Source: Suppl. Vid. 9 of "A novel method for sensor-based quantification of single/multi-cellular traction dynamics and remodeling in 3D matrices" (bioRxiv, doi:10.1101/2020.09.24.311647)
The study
The authors build a microfabricated PDMS sensor that holds a small 3D tissue of cells in rat-tail collagen I (2 mg/ml) between two grips, to measure the forces cells exert along the spring axis and the stiffness of the tissue.

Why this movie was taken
It films a tissue containing only FET human colorectal carcinoma cells, with no fibroblasts and no drug mentioned. Single panel, greyscale transmitted light (phase contrast), no fluorescent marker. The labelled sensing grip (left) belongs to the soft, force-sensing spring; the labelled fixed grip (right) belongs to the stiff spring. The cell-collagen tissue fills the gap between the grips and the spaces within them. Spring displacement is read from separate gauges away from the tissue, not obviously in this view. Imaged at 37 °C and 5% CO2, one image every 5 min; the printed clock runs from 01:30 to 17:25 hrs. Scale bar 50 µm.

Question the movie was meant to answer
What do FET cells do inside the 3D collagen over time, and what happens to the tissue and the grips meanwhile?

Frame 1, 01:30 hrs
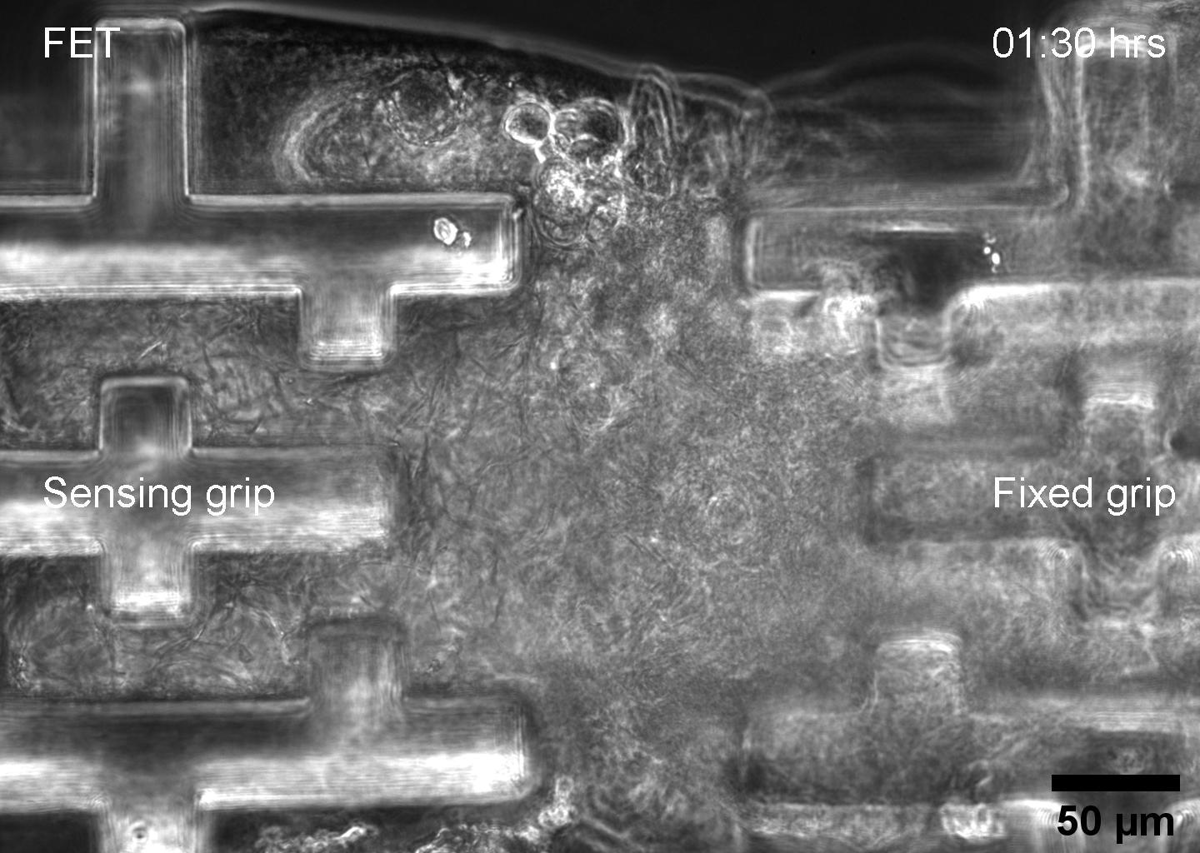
FET carcinoma cells have been seeded in a small block of collagen I that bridges two grips, so any net pull they exert on the fibres should pass through the network and draw the soft sensing grip toward the stiff fixed one. Collagen carries the load: fine, randomly oriented fibrils are resolved between the arms of the sensing grip, and the gel fills the gap and interlocks with the T-shaped arms that anchor it. In other work, epithelial cells grip collagen through integrins such as α2β1 and tension it with actomyosin, while E-cadherin junctions favour compact clusters over the elongated, strongly contractile form of fibroblasts. With no fibroblasts present, the movie tests what the cancer cells alone do to the matrix.

At 01:30 the tissue looks early and little remodelled. The clearest cells are a few rounded ones grouped at the upper free edge, beside the tip of the sensing grip, without visible long protrusions; they have probably not yet spread. Cells deeper in the gap cannot be told confidently from the granular, out-of-focus gel. No fibre bundles run from grip to grip, so there is no visible sign of strong directed tension, although a single frame cannot measure force. The grip spacing here is the baseline for later comparison.

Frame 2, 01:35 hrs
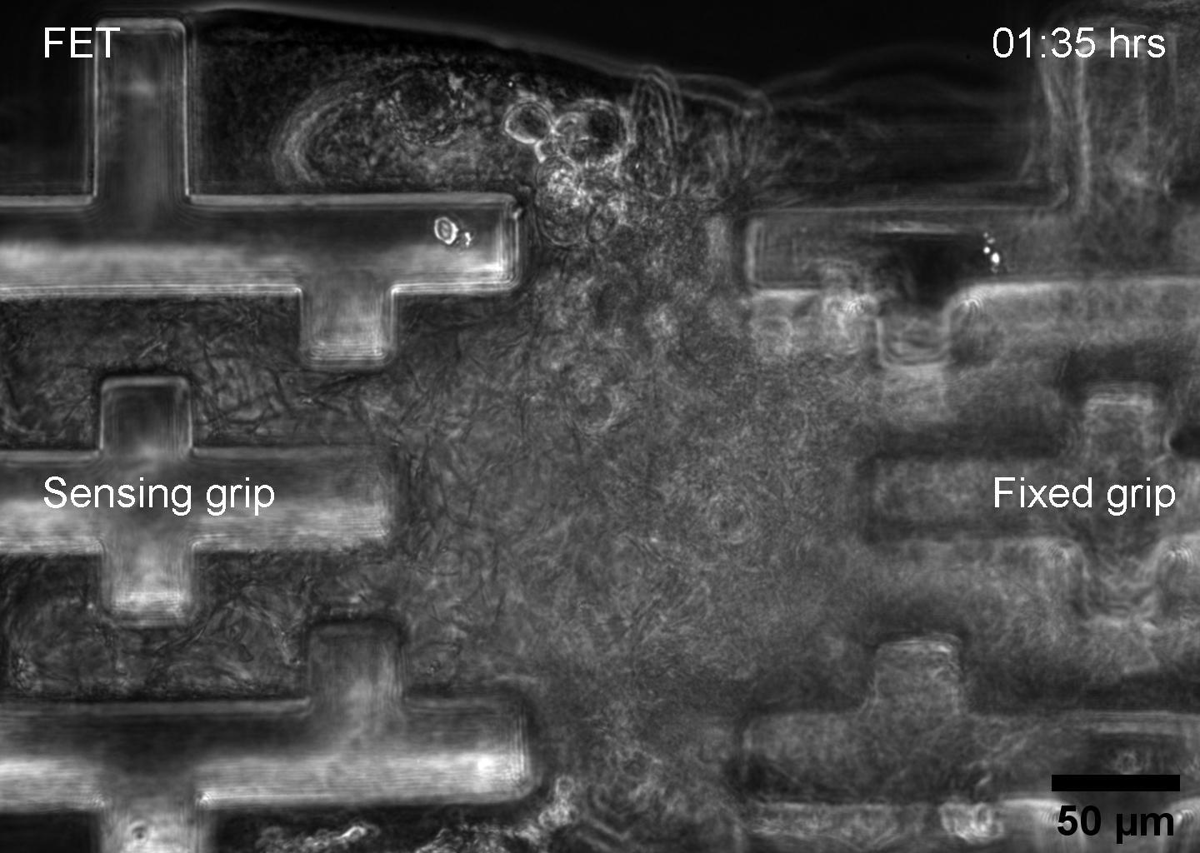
The tissue is mechanically quiet over these five minutes. The sensing grip keeps its distance from the fixed grip, and the fibrils between its arms stay randomly oriented, so the FET cells have not produced a net pull large enough to see here. Small tractions could still be present, because opposing pulls from scattered cells can cancel within the network, or strain only the collagen next to each cell. The whole field is dimmer, including around the fixed grip, but its arms have not moved, so this is a change in illumination rather than loss of matrix.

The cells at the free edge remain rounded and in contact, with no clear protrusions. Five minutes is short for carcinoma cells to build adhesions and spread in collagen. Faint round outlines within the gap are probably embedded FET cells, slightly easier to make out now, but too blurred to show any behaviour.

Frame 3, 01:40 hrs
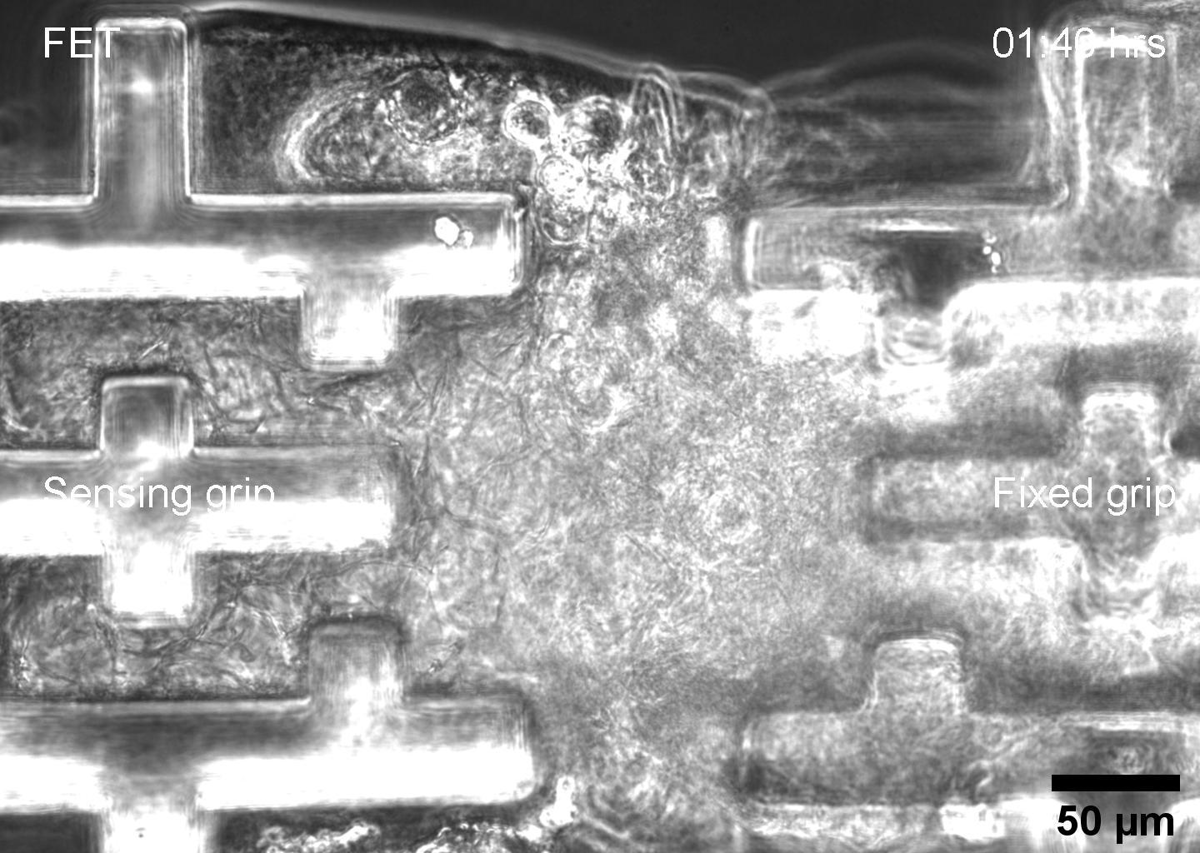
The FET tissue may already be starting to shorten, though only just measurably. Two separate arms of the sensing grip each creep about 0.4 µm toward the fixed grip in these five minutes, while the fixed arms stay still. Cells beginning to tension collagen could do this, but so could gel settling or warming of the soft spring soon after mounting. The apparent widening at some arm edges comes with a strong brightening of the whole field, so it is not part of that movement.

The collagen between and just beyond the sensing arms shows some longer, curved strands more distinctly. Cells could gather fibrils into strands by pulling on them, but here the strands neither converge on a visible cell nor run from grip to grip. A small change in focal plane, together with the brighter illumination, is the likelier explanation.

The cells at the free edge remain a compact, rounded group without clear protrusions. Glare hides their borders, so their altered outlines do not establish spreading or rearrangement. Whether they are building adhesions remains unresolved.

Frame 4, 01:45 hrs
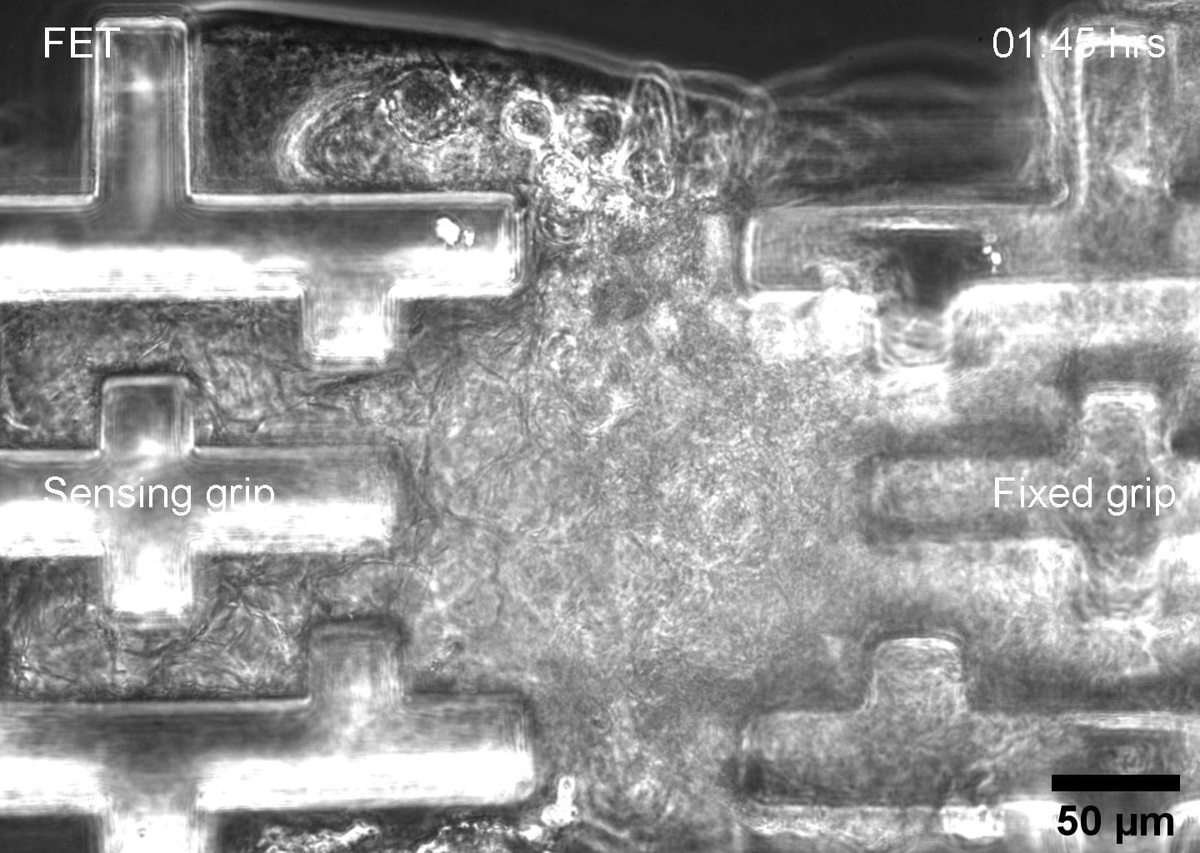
The FET tissue is shortening slowly, in steps too small to notice from one image to the next. The sensing grip gains about another 0.3 µm on the fixed grip, making nearly 1 µm since 01:30, while the fixed arms have not moved. The steady direction suggests a developing pull, though settling gel or a relaxing spring would look the same. Illumination has dropped again, but the curved collagen strands beside the middle sensing arm persist in nearly the same places. They are therefore real features of the network, though they have not visibly straightened, thickened or turned toward the fixed grip as fibres under strong tension would. They probably formed when the gel polymerised around the arms and cells.

At the free edge, the FET cells stay rounded and clustered. The bright material at the base of the cluster has changed outline, and an oval profile beside it is clearer. Small cell movements or membrane activity could do this, but a slight focus shift and less glare could too, so neither spreading nor migration is established. Rounded profiles among the strands in the gap may be embedded cells, but their borders remain too indistinct to confirm it.

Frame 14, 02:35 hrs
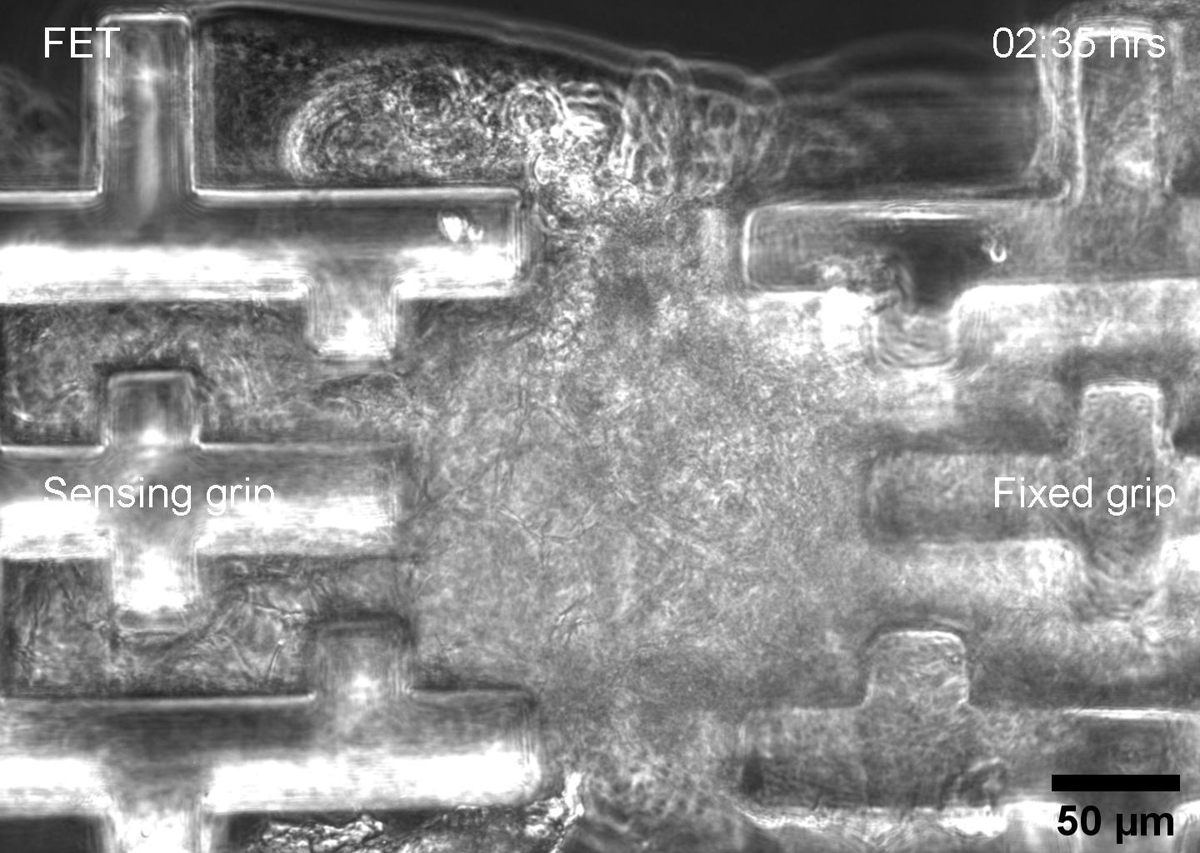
The FET tissue is shortening while its cells at the free edge change shape and packing. From 01:30 to 02:35 the sensing grip moves about 3 µm toward the fixed grip, most of it in the last 50 minutes, with both of its tracked arms moving alike and the fixed grip shifting by a few tenths of a micrometre at most. The creep is smooth and slows toward the end, so it could be cells taking up slack in fresh collagen, or passive settling of the gel or soft spring.

At 01:45 several rounded cells had separate outlines. By about 01:55 the larger one farther from the sensing arm has lost its round border to stacked, curved rims, and by 02:35 the group is a more crowded, lobed mass with small rounded bulges beside the arm tip. Cortical actomyosin and E-cadherin adhesion could pull neighbours together like this, and the bulges could be blebs, but particles on the grips blur over the same period, so a drifting focal plane contributes. None sends out a long protrusion.

The curved strands in the gap fade without being visibly pulled anywhere; the changed focal plane explains this better than collagen digestion, since fibrils between the lower sensing arms persist.

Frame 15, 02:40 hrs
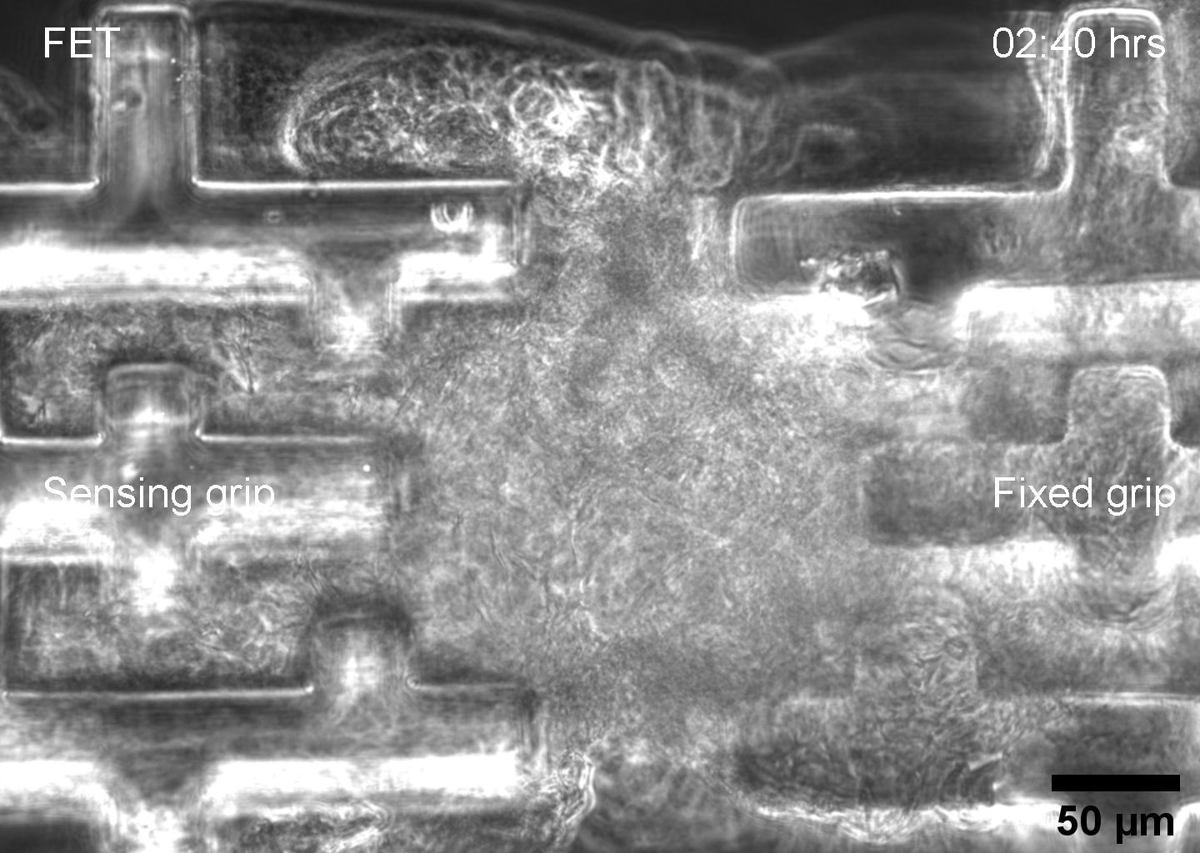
The tissue carries no more visible net tension than it did five minutes ago. Both grips jump sideways together by about 3–4 µm, while along the spring axis the sensing grip and the centre of the fixed arm's tooth keep their places. Contraction by the FET cells would instead draw the soft sensing grip toward the stiff one, so this is a stage shift. A refocus came with it: the fixed arm's outline spreads on both sides, which makes its tip look nearer without any real approach.

The collagen now shows short, dark, splayed strands between the upper sensing arms and wavy texture around the lower fixed arm. Their sudden appearance in a new plane suggests existing matrix coming into view. Cells bundling fibrils would more likely do so gradually, and no cell is visible at the point where the strands meet.

The FET cluster stays attached at the free edge without long protrusions. Its rounded bulges soften and its outlines change with focus, so the merging and possible blebbing I described at 02:35 are less secure than I suggested.

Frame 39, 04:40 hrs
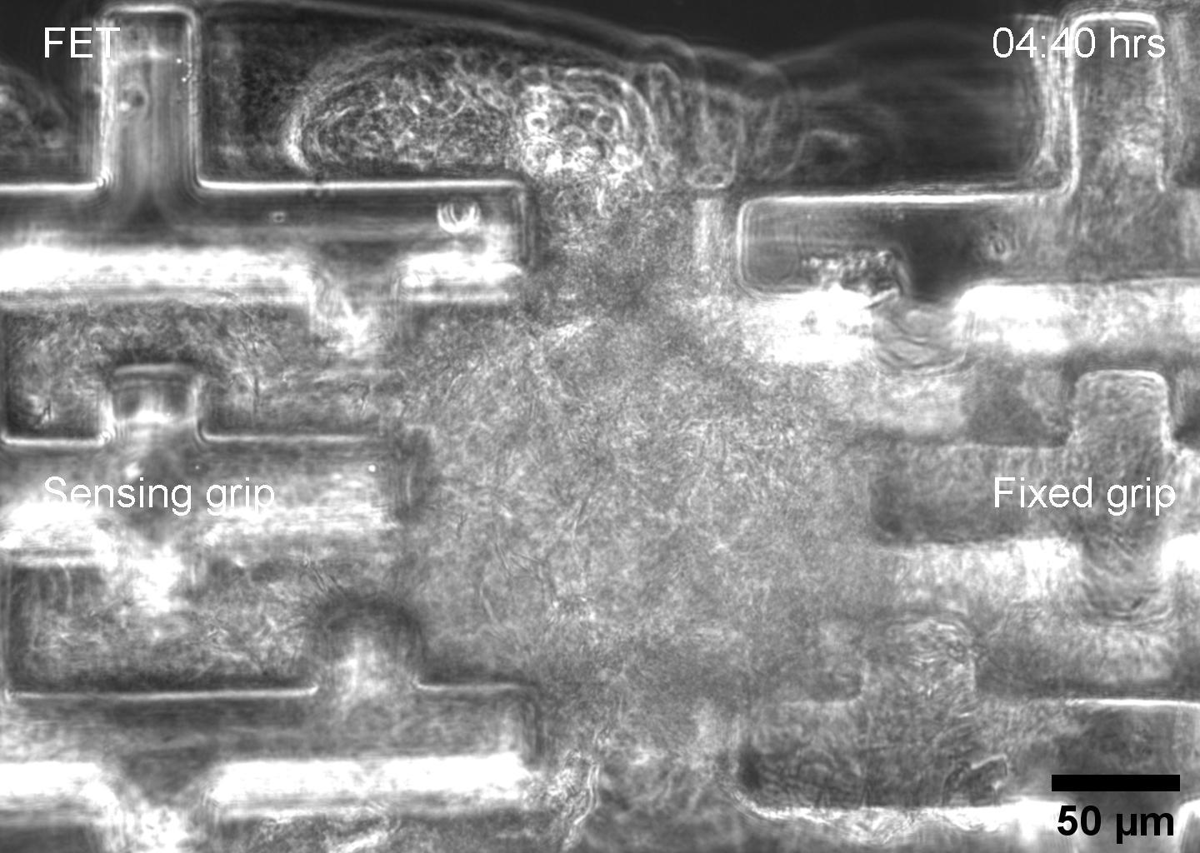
The FET cells at the free edge are repacking into a more compact, dome-like group while staying attached to the collagen. Over two hours their irregular, lobed mass gains a smoother outer contour, and round profiles appear within it around 04:00 and keep changing position and outline. That turnover, beside grip edges that stay sharp, makes real cell movement likelier than focus alone, so it partly restores the activity I had downgraded at 02:40. Cortical tension and cell–cell adhesion would round up a cluster like this; the profiles could be whole cells or blebs. No cell invades the gel with a visible long protrusion.

Below the upper sensing arm, a short oblique collagen strand becomes distinct by about 04:00 and persists. Local traction may be aligning fibrils there, though no attached cell is visible and a focus change could contribute. Both grips drift the same way, but the sensing grip drifts farther and closes the gap by about another 1 µm. That is roughly 4 µm since 01:30, a small but consistent shortening that has slowed since the first hour.

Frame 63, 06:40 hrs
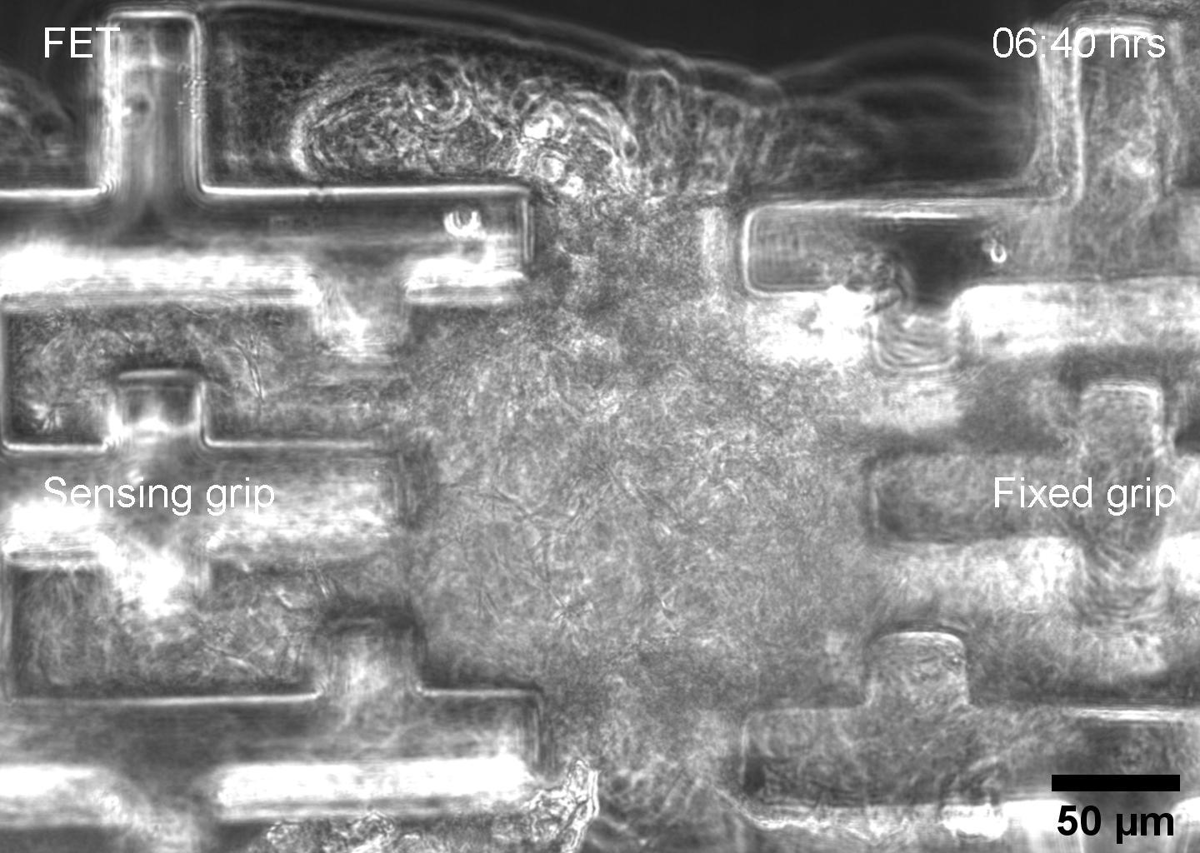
The FET cells at the free edge keep rearranging within their cluster, not moving out into the collagen. Beside the tip of the upper sensing arm, the round profiles change position and outline repeatedly, and the irregular group ends as a smaller-looking mound with a smooth, curved outer rim. The adjoining granular dome, probably more FET cells, also shows clearer round outlines. Cortical tension and cell–cell adhesion could produce this packing, but the outer contour fluctuates along the way, so steady compaction is not proven. No long protrusion is visible.

The collagen near the middle sensing arm shows more distinct branching strands late in the interval. Cell traction could gather fibrils, but no cell is visible where they meet, and the lower fixed arm sharpens as well, so refocusing is at least as likely. The grips share a sideways drift, yet along the spring axis the gap narrows by about another 1 µm. Collagen beside the sensing grip moves toward the fixed grip, while collagen in the far half moves slightly the other way, so the tissue shortens within itself and is not just carried along. The total is now about 5 µm.

